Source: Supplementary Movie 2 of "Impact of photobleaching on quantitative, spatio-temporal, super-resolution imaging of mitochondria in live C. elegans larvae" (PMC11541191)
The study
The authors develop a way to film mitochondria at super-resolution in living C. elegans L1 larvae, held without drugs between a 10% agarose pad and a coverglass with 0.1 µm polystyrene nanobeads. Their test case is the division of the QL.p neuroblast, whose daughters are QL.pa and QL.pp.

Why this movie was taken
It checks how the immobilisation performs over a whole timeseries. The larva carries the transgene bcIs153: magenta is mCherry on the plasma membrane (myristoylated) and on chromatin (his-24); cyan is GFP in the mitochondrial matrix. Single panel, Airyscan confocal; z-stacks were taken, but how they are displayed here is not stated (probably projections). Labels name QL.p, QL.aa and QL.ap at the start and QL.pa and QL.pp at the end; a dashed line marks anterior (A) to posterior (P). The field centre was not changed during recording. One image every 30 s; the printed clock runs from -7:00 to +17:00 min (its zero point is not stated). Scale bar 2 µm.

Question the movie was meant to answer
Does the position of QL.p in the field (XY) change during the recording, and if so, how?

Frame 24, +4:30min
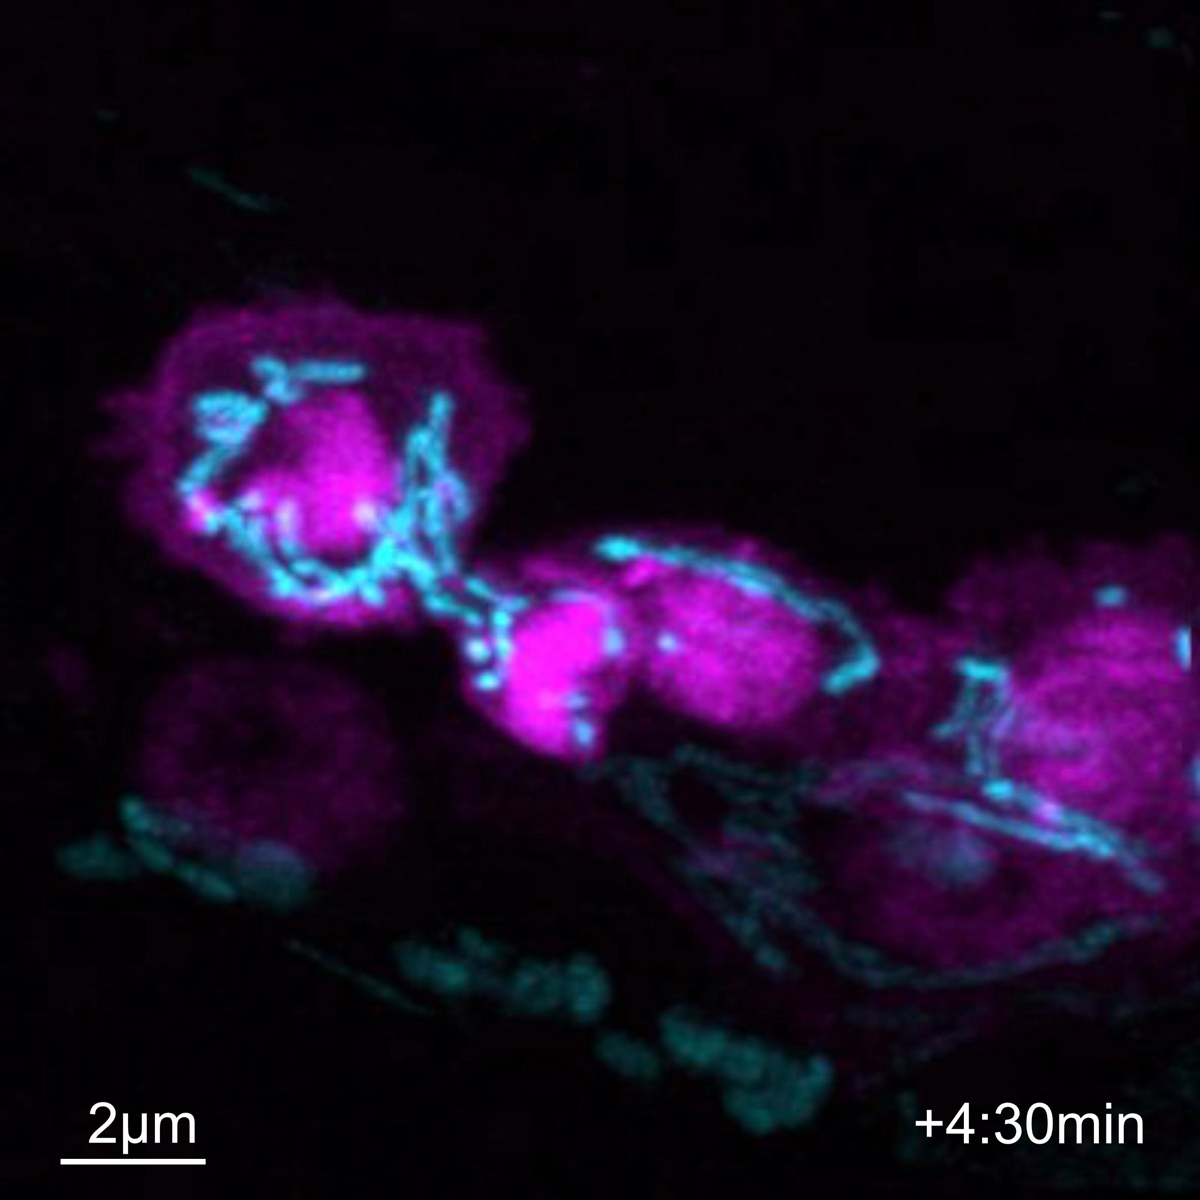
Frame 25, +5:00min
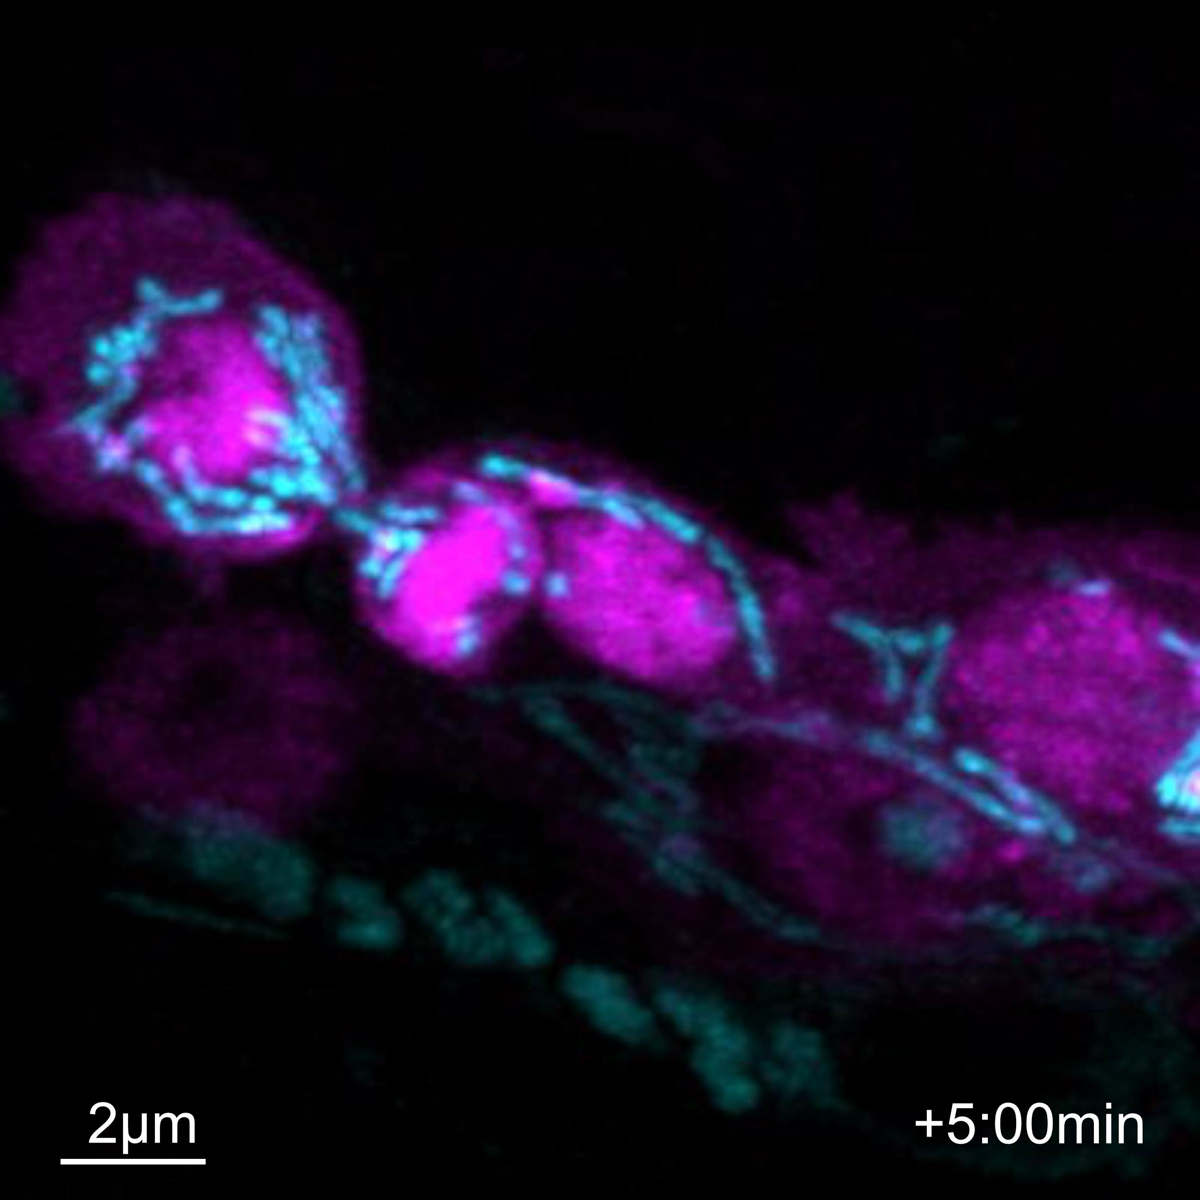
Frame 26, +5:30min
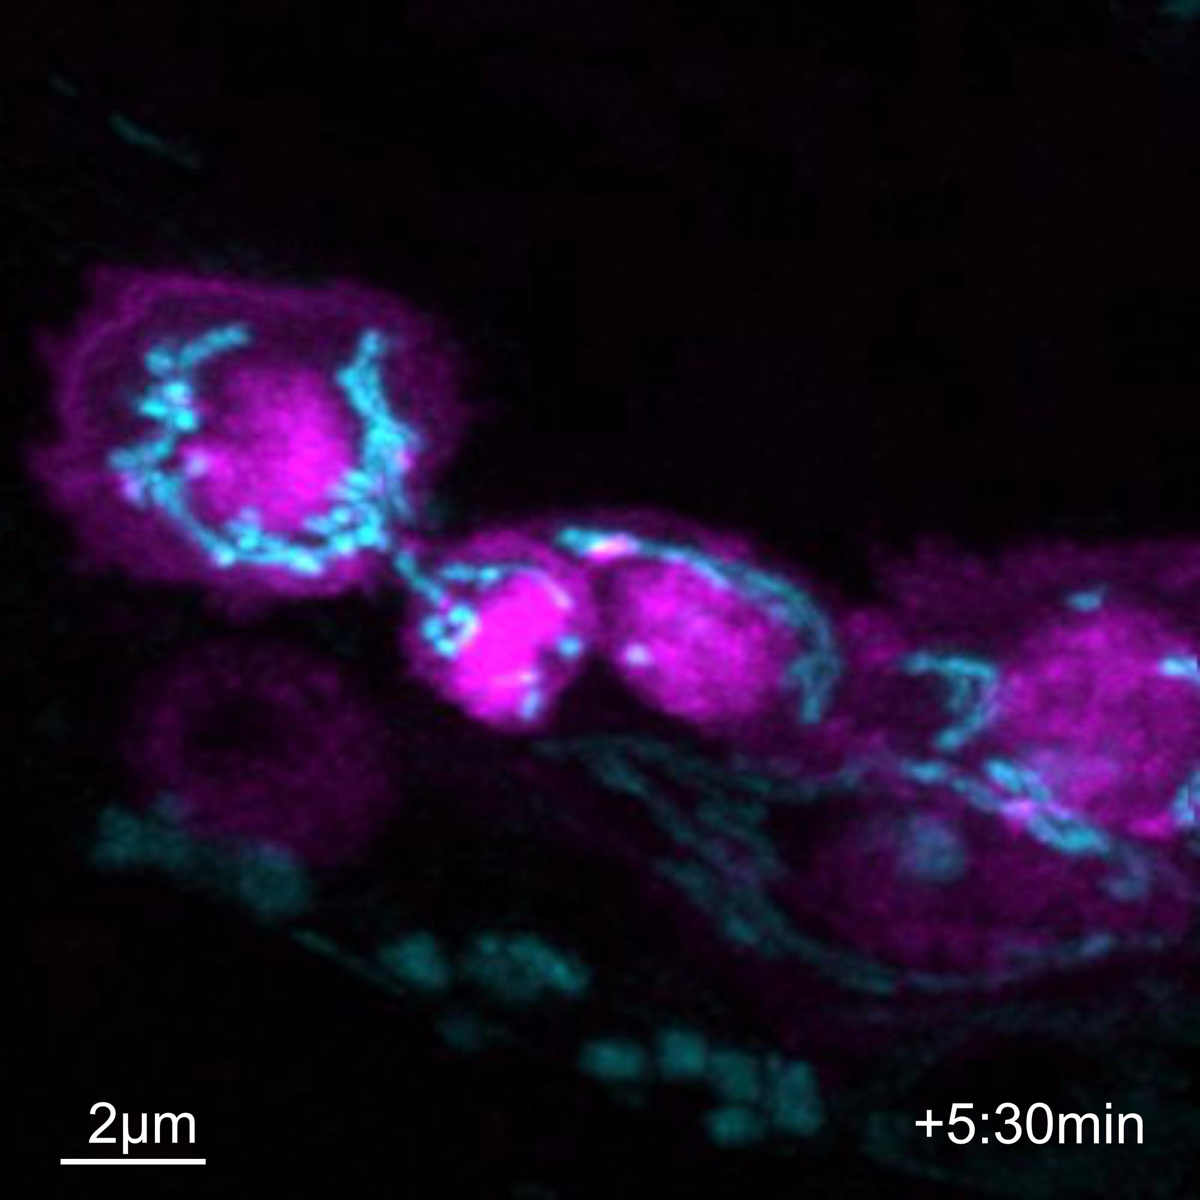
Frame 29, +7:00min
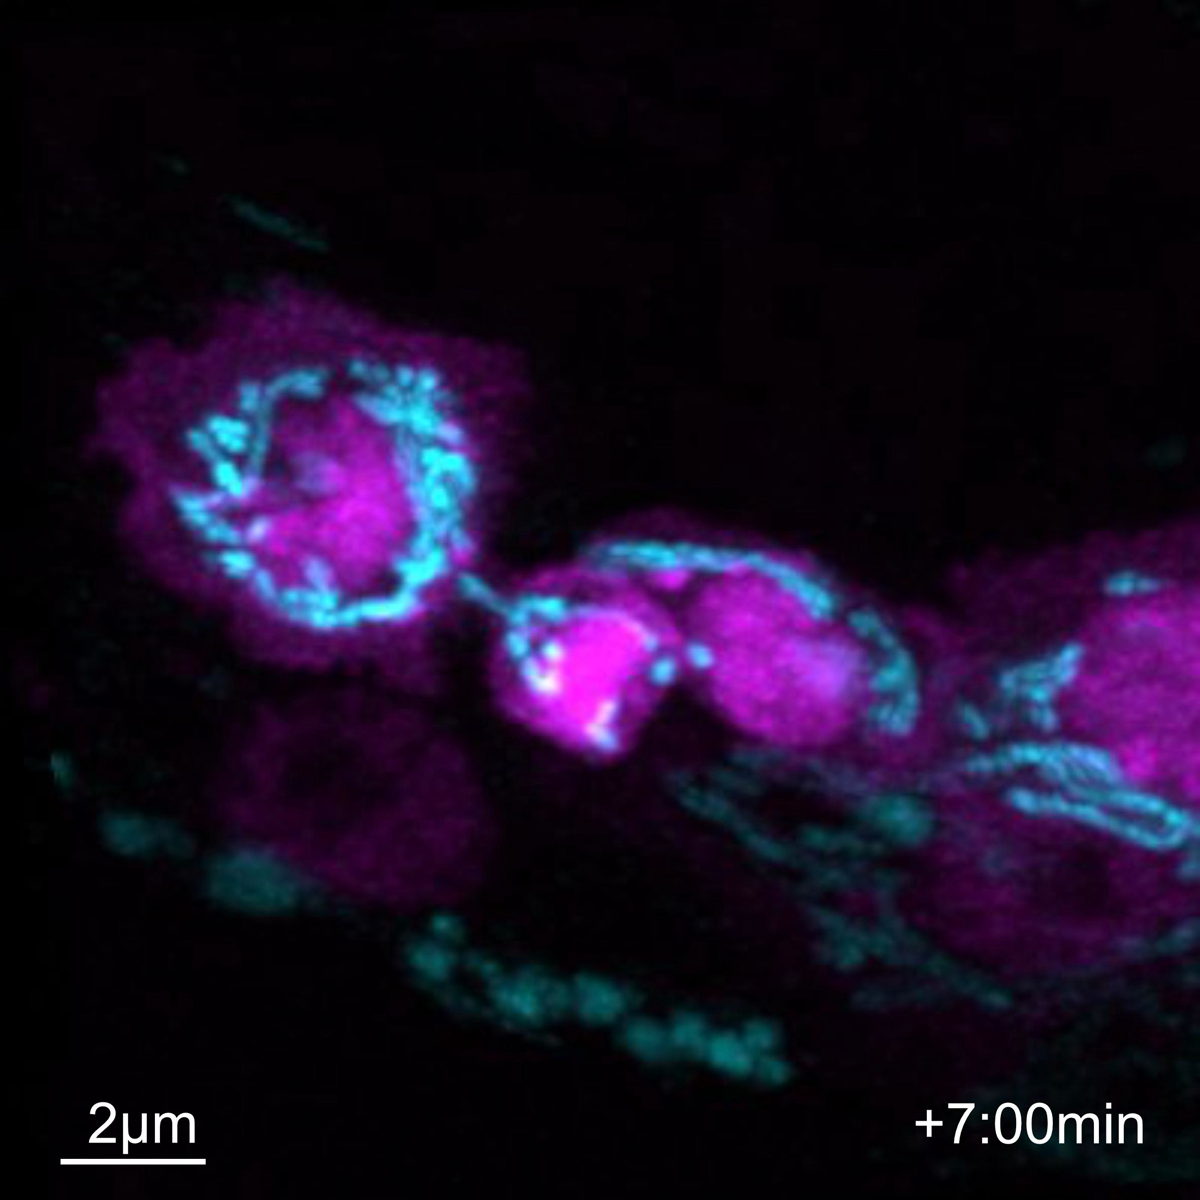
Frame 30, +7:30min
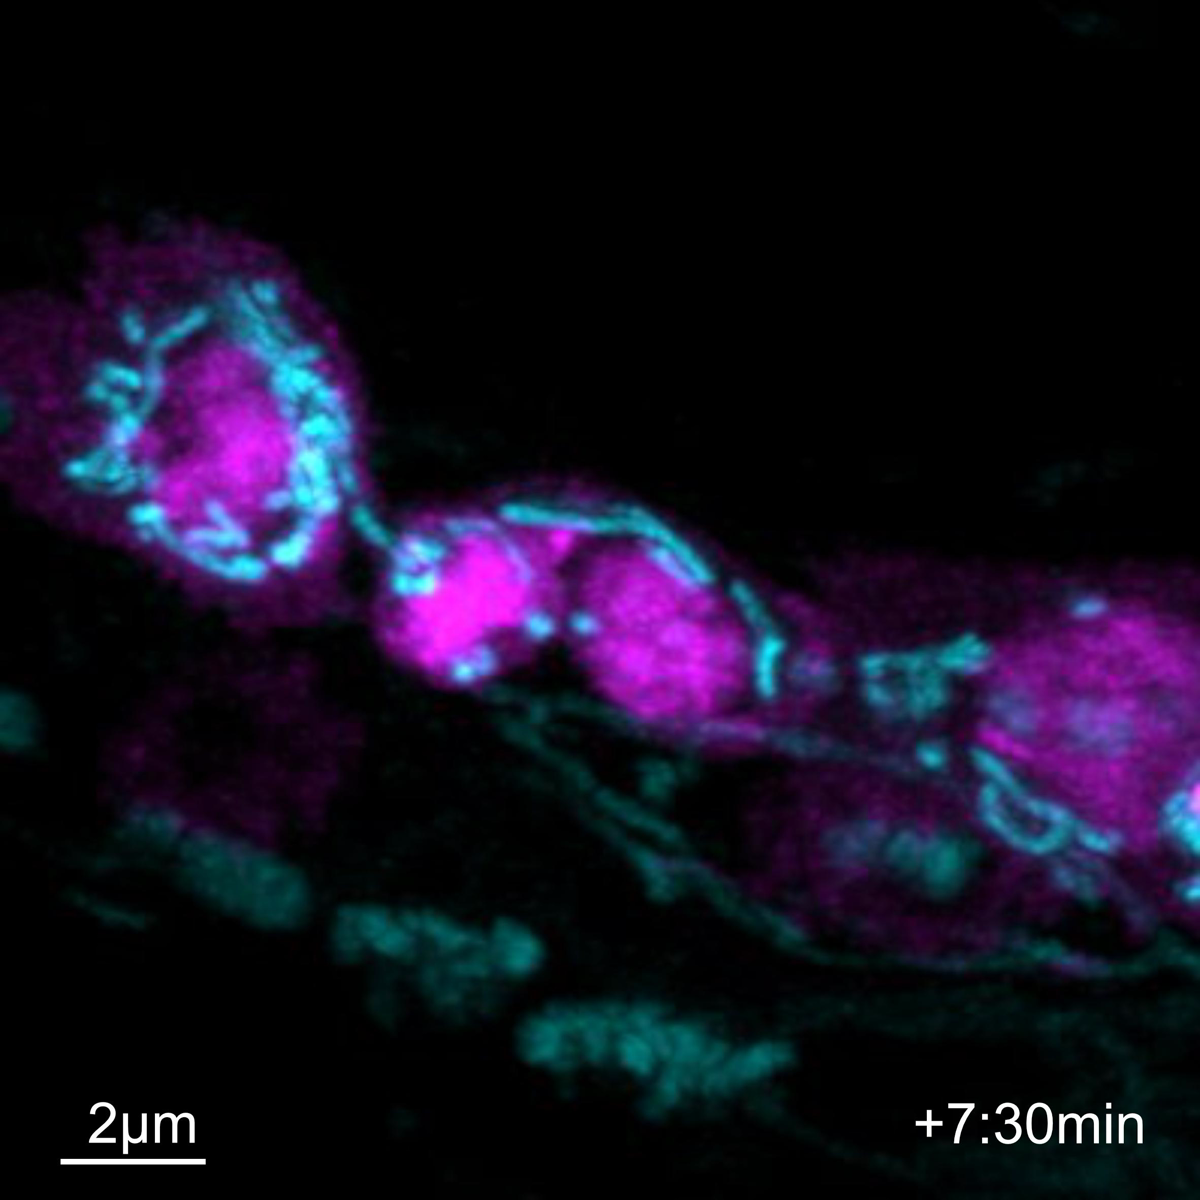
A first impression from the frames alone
Both cells fated to die have smooth, dense chromatin; both survivors have mottled chromatin. Seen: QL.aa's HIS-24::mCherry is small and fairly even throughout, and QL.pp's becomes round, bright and even, whereas QL.ap is large and speckled and QL.pa turns pale and mottled. Known: QL.aa and QL.pp are fated to die, while QL.ap and QL.pa's descendants survive. Inference: chromatin texture may follow fate well before apoptotic fragmentation, or simply follow small nuclear size. QL.aa is older than QL.pp, so recent mitosis alone does not explain its compactness. Display saturation could hide texture in the bright nuclei.

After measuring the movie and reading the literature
Doomed cells have smaller, brighter nuclei
In one worm larva the two cells destined to die had smaller, brighter nuclei with relatively less mottling than their surviving sisters, but one was still visibly mottled and the other was overexposed, so nothing here separates coming death from simply having a small nucleus.

The tests that would settle this could not be run: nuclei of equal size with different fates, or blocked death, in unsaturated stacks. What follows is one animal and two sister pairs.

In C. elegans, QL.a and QL.p each divide into a small daughter that dies (QL.aa, QL.pp) and a larger one that survives or gives surviving cells (QL.ap, QL.pa). The first reader saw smooth, dense chromatin in the doomed cells and mottled chromatin in the survivors.

Size and density hold in 2 of 2 pairs. The doomed nucleus is smaller and brighter in 5 of 5 frames for QL.aa against QL.ap and 9 of 9 for QL.pp against QL.pa, covering about half the area.

Smoothness holds only in a relative sense. Texture divided by brightness is lower in the doomed nucleus in all those frames. But QL.aa is visibly mottled at its own contrast, and its absolute mottling is lower than QL.ap's in only 1 of 5 frames. In single sections of Movie 1, the same animal, structure shared between planes is 8-9% of the mean in QL.aa and 14-15% in QL.ap, yet the same in grey levels.

QL.pp is overexposed, with 44% of pixels at the ceiling, so its true texture cannot be read. Clipping other nuclei equally removes about half or more of the gap, but not all: matched for size and clipping, QL.pa still has more texture in 9 of 9 frames. That counts against a pure display explanation. Shrinking QL.ap to QL.aa's size nearly closes their gap in projection (0.091-0.099 against 0.087), but not in single sections. That counts against a pure size explanation.

I still favour fate-independent packing, helped by clipping and, in QL.pp, recent mitosis. A similar genome in a smaller nucleus gives denser histone; in flies this difference disappears when sister nuclei are equal, which is the nearest known result. The residue could come from tighter packing itself, extra unbound histone or fate; none was tested. NuRD depletion from the apoptotic QR.aa keeps fate possible. Fig. S8a, with another marker, shows a small QL.pp not clearly brighter or smoother, which argues against a robust death signature.

The paper shows a small bright QL.pp in Fig. 2a without measuring nuclei. What is left as new is the relation in two Q-lineage pairs of one larva, and an unexplained lower relative texture.

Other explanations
1. Fate-linked early chromatin change (about 10%). For: relative texture lower in 2 of 2 doomed nuclei and a residue beyond simulated size and clipping; in QR.a, NuRD is lower in the apoptotic daughter. Against: fate and size fully confounded; QL.aa visibly mottled with undiminished absolute contrast; Fig. S8a; mean QL.pp survival about 145 min, so very early.
2. Recent mitosis as the main cause (about 10%; also a likely partial cause in QL.pp). For: QL.pp starts as a telophase mass. Against: does not explain QL.aa, born before the recording.
3. More total or unbound HIS-24::mCherry in the doomed cells (about 10%). Would give equal absolute mottling on a brighter even floor, as seen; neither shown nor excluded.
4. Projection, noise and display alone (about 5%). Against: QL.aa/QL.ap difference persists in unprojected, nearly unsaturated sections using structure shared between planes.

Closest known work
Nearest: PMC8491657 (opened). Drosophila neuroblasts make unequal sister nuclei; His2A signal weakens in the larger one as it decondenses; the difference persists between unequal nuclei in one cytoplasm and vanishes between equal ones. Same: smaller nucleus, denser histone. Different: fly, smaller daughter not doomed, no texture measure. Left as new: the same relation seen in 2 Q-lineage pairs of one worm, and a lower relative texture of unknown cause.
PMC11245309 (opened): NuRD subunits 1.5-1.8-fold higher in surviving QR.ap than apoptotic QR.aa; same histone marker as a label; no compaction or texture in passages read.
PMC12322191 (opened): same strain and division; cell volume ratio 3.33, mitochondria, survival time; no chromatin measure in passages read.
PMC8885824 (opened) and PMC11125515 (opened): Q daughter-size control; histone only a marker.
PMC9536578 (not opened; abstract): size threshold for death.

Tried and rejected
Rejected: my earlier reading that clipping accounts for most or all of QL.pp's smoothness; matched tests left a consistent residue. Rejected: that size alone explains QL.aa vs QL.ap; true only roughly in projection, not in single sections. Movie 1 as a replicate (same animal). Simple peak seeds replaced by blob detection. QL.pa/QL.ap outlines on bright sub-regions excluded. One script crashed and was rerun. One QL.ap section pair misregistered at the edge, not used. Total histone not estimated, because frames are apparently projections and QL.pp is clipped.

